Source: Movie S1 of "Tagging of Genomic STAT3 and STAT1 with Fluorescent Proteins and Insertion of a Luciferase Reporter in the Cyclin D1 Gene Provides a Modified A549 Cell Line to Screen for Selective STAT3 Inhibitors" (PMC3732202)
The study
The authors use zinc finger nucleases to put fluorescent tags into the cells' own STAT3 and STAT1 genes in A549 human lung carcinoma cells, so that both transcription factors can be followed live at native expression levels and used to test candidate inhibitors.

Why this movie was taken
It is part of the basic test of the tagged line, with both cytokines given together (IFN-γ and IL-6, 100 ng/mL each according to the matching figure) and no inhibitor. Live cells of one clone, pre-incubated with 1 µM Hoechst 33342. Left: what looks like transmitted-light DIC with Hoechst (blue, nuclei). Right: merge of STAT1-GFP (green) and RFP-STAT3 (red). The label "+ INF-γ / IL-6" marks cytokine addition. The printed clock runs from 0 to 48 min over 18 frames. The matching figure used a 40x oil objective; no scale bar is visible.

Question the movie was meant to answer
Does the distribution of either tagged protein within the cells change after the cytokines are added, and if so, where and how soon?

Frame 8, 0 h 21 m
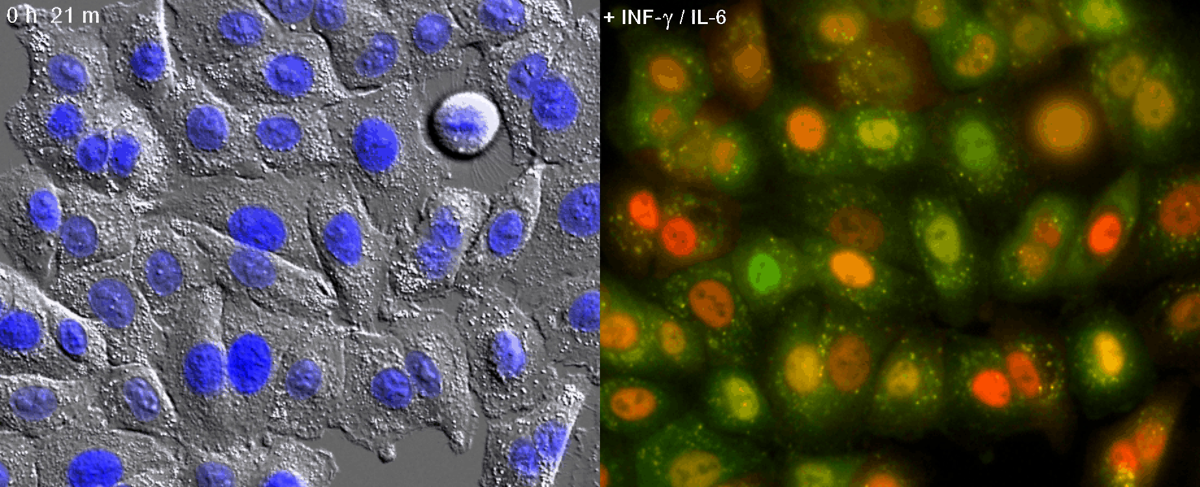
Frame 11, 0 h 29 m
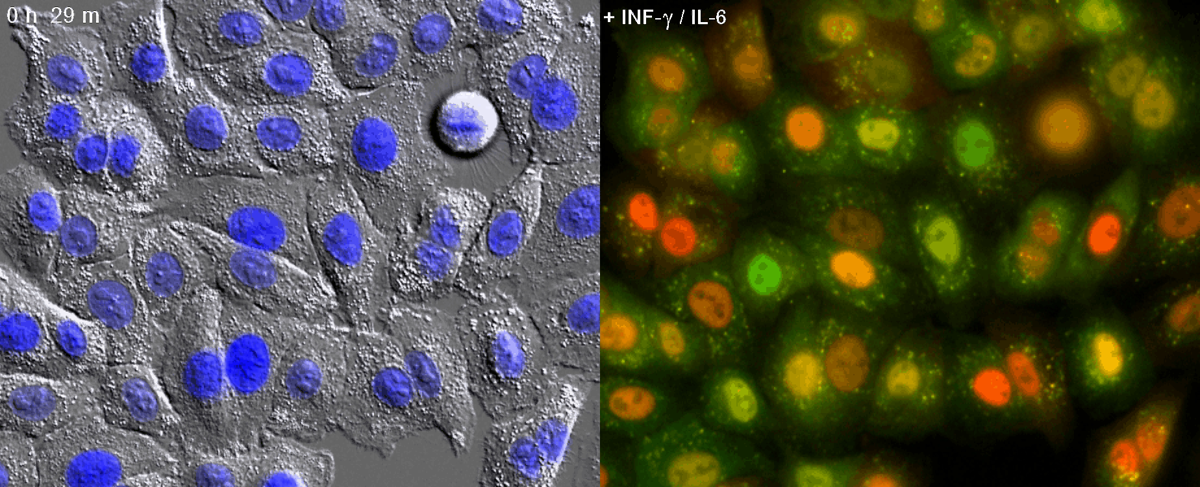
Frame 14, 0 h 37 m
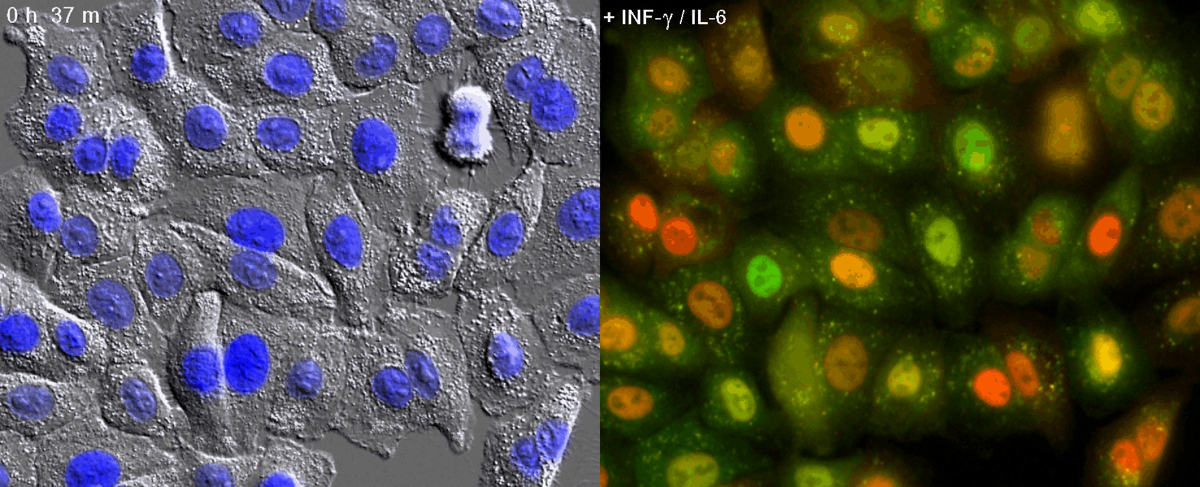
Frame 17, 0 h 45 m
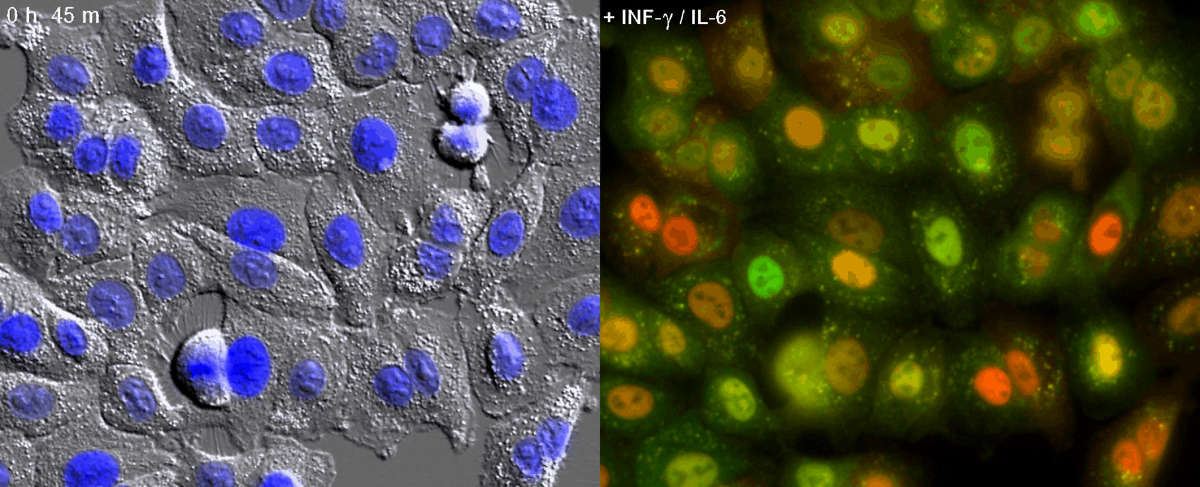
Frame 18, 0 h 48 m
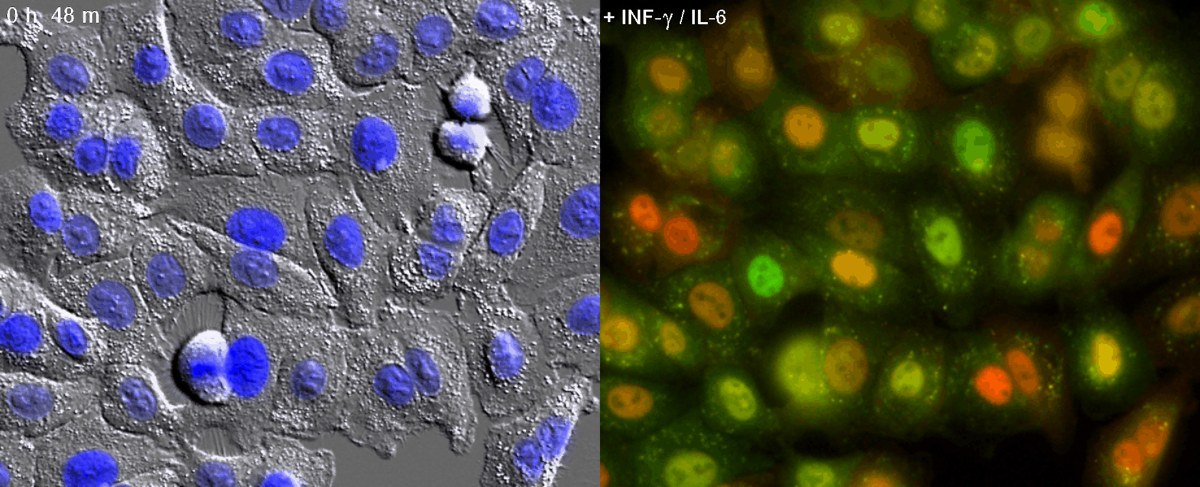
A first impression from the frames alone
A cytokine-filled nucleus empties both STATs as its cell enters mitosis, before rounding or plate formation. Seen: both STATs are nuclear at 32 min, leaking at 34 min and spread through a still-elongated cell at 37 min. The DNA stays in place, and the cell rounds and forms a plate only from 40 to 45 min. Adjacent interphase nuclei stay full. Inference: envelope breakdown ends retention, so nuclear accumulation depends on compartment transport rather than on stable chromatin binding. Division could then interrupt an ongoing cytokine response in single cells. Programmed mitotic export or dephosphorylation is the alternative.

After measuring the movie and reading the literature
Dividing cell empties cytokine-loaded STATs from its nucleus
In the one cell seen to start dividing after IFN-γ and IL-6 had filled its nucleus with STAT1 and STAT3, both proteins spread through the whole cell within about five minutes, as expected if the nuclear envelope opens, with STAT3 appearing to leave slightly before STAT1.

In Movie S1 one cell, lower left-centre, fills its nucleus with both STATs after IFN-γ and IL-6 and then loses them as it enters mitosis. It is the only cytokine-loaded nucleus seen to do so (1 of 1; no comparable cell in S2-S4). The nucleus/cytoplasm ratio falls from about 4.1 (STAT3) and 2.2 (STAT1) at 26 min to 1.23 and 1.16 at 37 min. None of 27 other tracked nuclei changes comparably, and signal over the cell is conserved, so the proteins move rather than vanish. At 37 min the cell is still elongated with DNA in its old position but clumping; it rounds by 40 min and forms a plate by 43-45 min. The observation is confirmed.

The cause is not seen: no envelope marker, NLS reporter or phospho-STAT stain exists in these data. The best inference is that the nuclear barrier fails and soluble STATs mix. One cell in S3 supports this from the other side: before any cytokine its STAT1-dark nucleus fills as it contracts (ratio 0.75 to 1.00), while none of five neighbours reaches 1.00. STAT3 was already even there and says nothing. In S1 a metaphase cell shows both STATs cell-wide without plate enrichment, and a plate-stage cell in Fig S1 has a dark STAT1 band at its DNA.

The first reader's wider inference goes too far. Release shows that most STAT is not stably on chromatin at mitotic entry, but condensation may detach it then; how interphase nuclei retain STATs, and whether the response is interrupted, are untested.

One detail was missed. At 34 min 41-57% of the STAT3 gradient but only 13-23% of the STAT1 gradient is gone, whatever the measuring region, and greyscale panels of Fig 4A show the same. It is therefore not a video artefact, but it is one cell; at 32 min the drop is within the range of other nuclei, and sequential exposure could cause it.

The paper shows the cell mid-leak in Fig 4A and in mitosis in Fig S1, without comment in the passages read. STAT1 dispersal at envelope loss is published in fixed HeLa cells with and without EGF (PMC4356954), Stat3 exclusion from mitotic chromosomes in live ES cells (PMC5156526), and early barrier leak in DT40 cells (PMC8823707). This is a live example of a known kind; only the STAT3-first order merits retesting, with simultaneous two-colour imaging and an NLS reporter.

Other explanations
1. Programmed export or dephosphorylation before breakdown as main cause: about 0.08. For: STAT3 falls first (1 cell). Against: STAT1 follows by 37 min and in the 1 S3 cell STAT1 enters instead of leaving. Not excluded as a contribution, because the S3 cell was unstimulated.
2. Rounding, thickness or focus: under 0.02. Cell still elongated at frame 14 and neighbours sharp.
3. Bleaching or degradation: under 0.02. Total conserved, 27 of 27 other nuclei retained.
4. Codec or repeated frames: under 0.01. Fewer than 0.2% of target-region pixels identical between frames; Fig 4A shows the leak.
5. For the STAT3 lead alone (1 cell): sequential exposure during a fast breakdown about 0.4 (the Methods passages give filter sets but not exposure order or interval); different DNA binding or partial pore opening about 0.3; earlier STAT3 inactivation about 0.2 (red in other nuclei also drifts down to 0.89±0.07 by frame 17); bleed-through or scaling about 0.1.

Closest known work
Nearest: PMC4356954 (opened, passages): fixed HeLa, dSTORM of STAT1 with or without EGF; STAT1 is scattered through the cell when the envelope disappears, fewer molecules round the chromosomes, nucleus/cytoplasm ratio below 0.5. Same: STAT1 dispersal, also after a stimulus. Differs: fixed, EGF, no STAT3, no release followed in time.
PMC5156526 (opened, passages): live mouse ES cells, Stat3 is one of two factors excluded from mitotic chromosomes. Same: live STAT3 off mitotic chromosomes. Differs: Halo-tagged lines, no cytokine loading and release.
PMC8823707 (opened, passages): DT40, 3xGFP-NLS leaks before lamin B1 breakdown. Same: barrier loss before overt breakdown. Differs: reporter, not STATs.
PMC7296103 (opened, passages): live STAT1 import and mobility; no mitosis passage returned.
Left as new: a live view in one cell of both STATs leaving a cytokine-filled nucleus, and the possible STAT3-first order.

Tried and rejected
Export as the main cause: disfavoured, not excluded, by the opposite S3 gradient (1 cell, STAT1 only). Focus, bleaching and codec: rejected by neighbours, conserved total and Fig 4A. Retention on mitotic chromosomes: no enrichment seen, but widefield blur and posterisation could hide weak binding. First nucleus tracking (39 tracks) gave an R/G minimum of 0.69 in other nuclei; stricter matching, leaving out edge cells and the metaphase cell, gave 28 tracks and a clean outlier at frame 13, not at frame 12. Fixed cytoplasm boxes fail after rounding, so ratios after frame 14 are not used. Fixed S3 discs fell off the nucleus and were replaced by a darkest-spot search with five neighbour controls, which is biased towards low green but equally so in all cells. Searches for live STAT release at mitosis or STAT3 leaving first found no direct match.

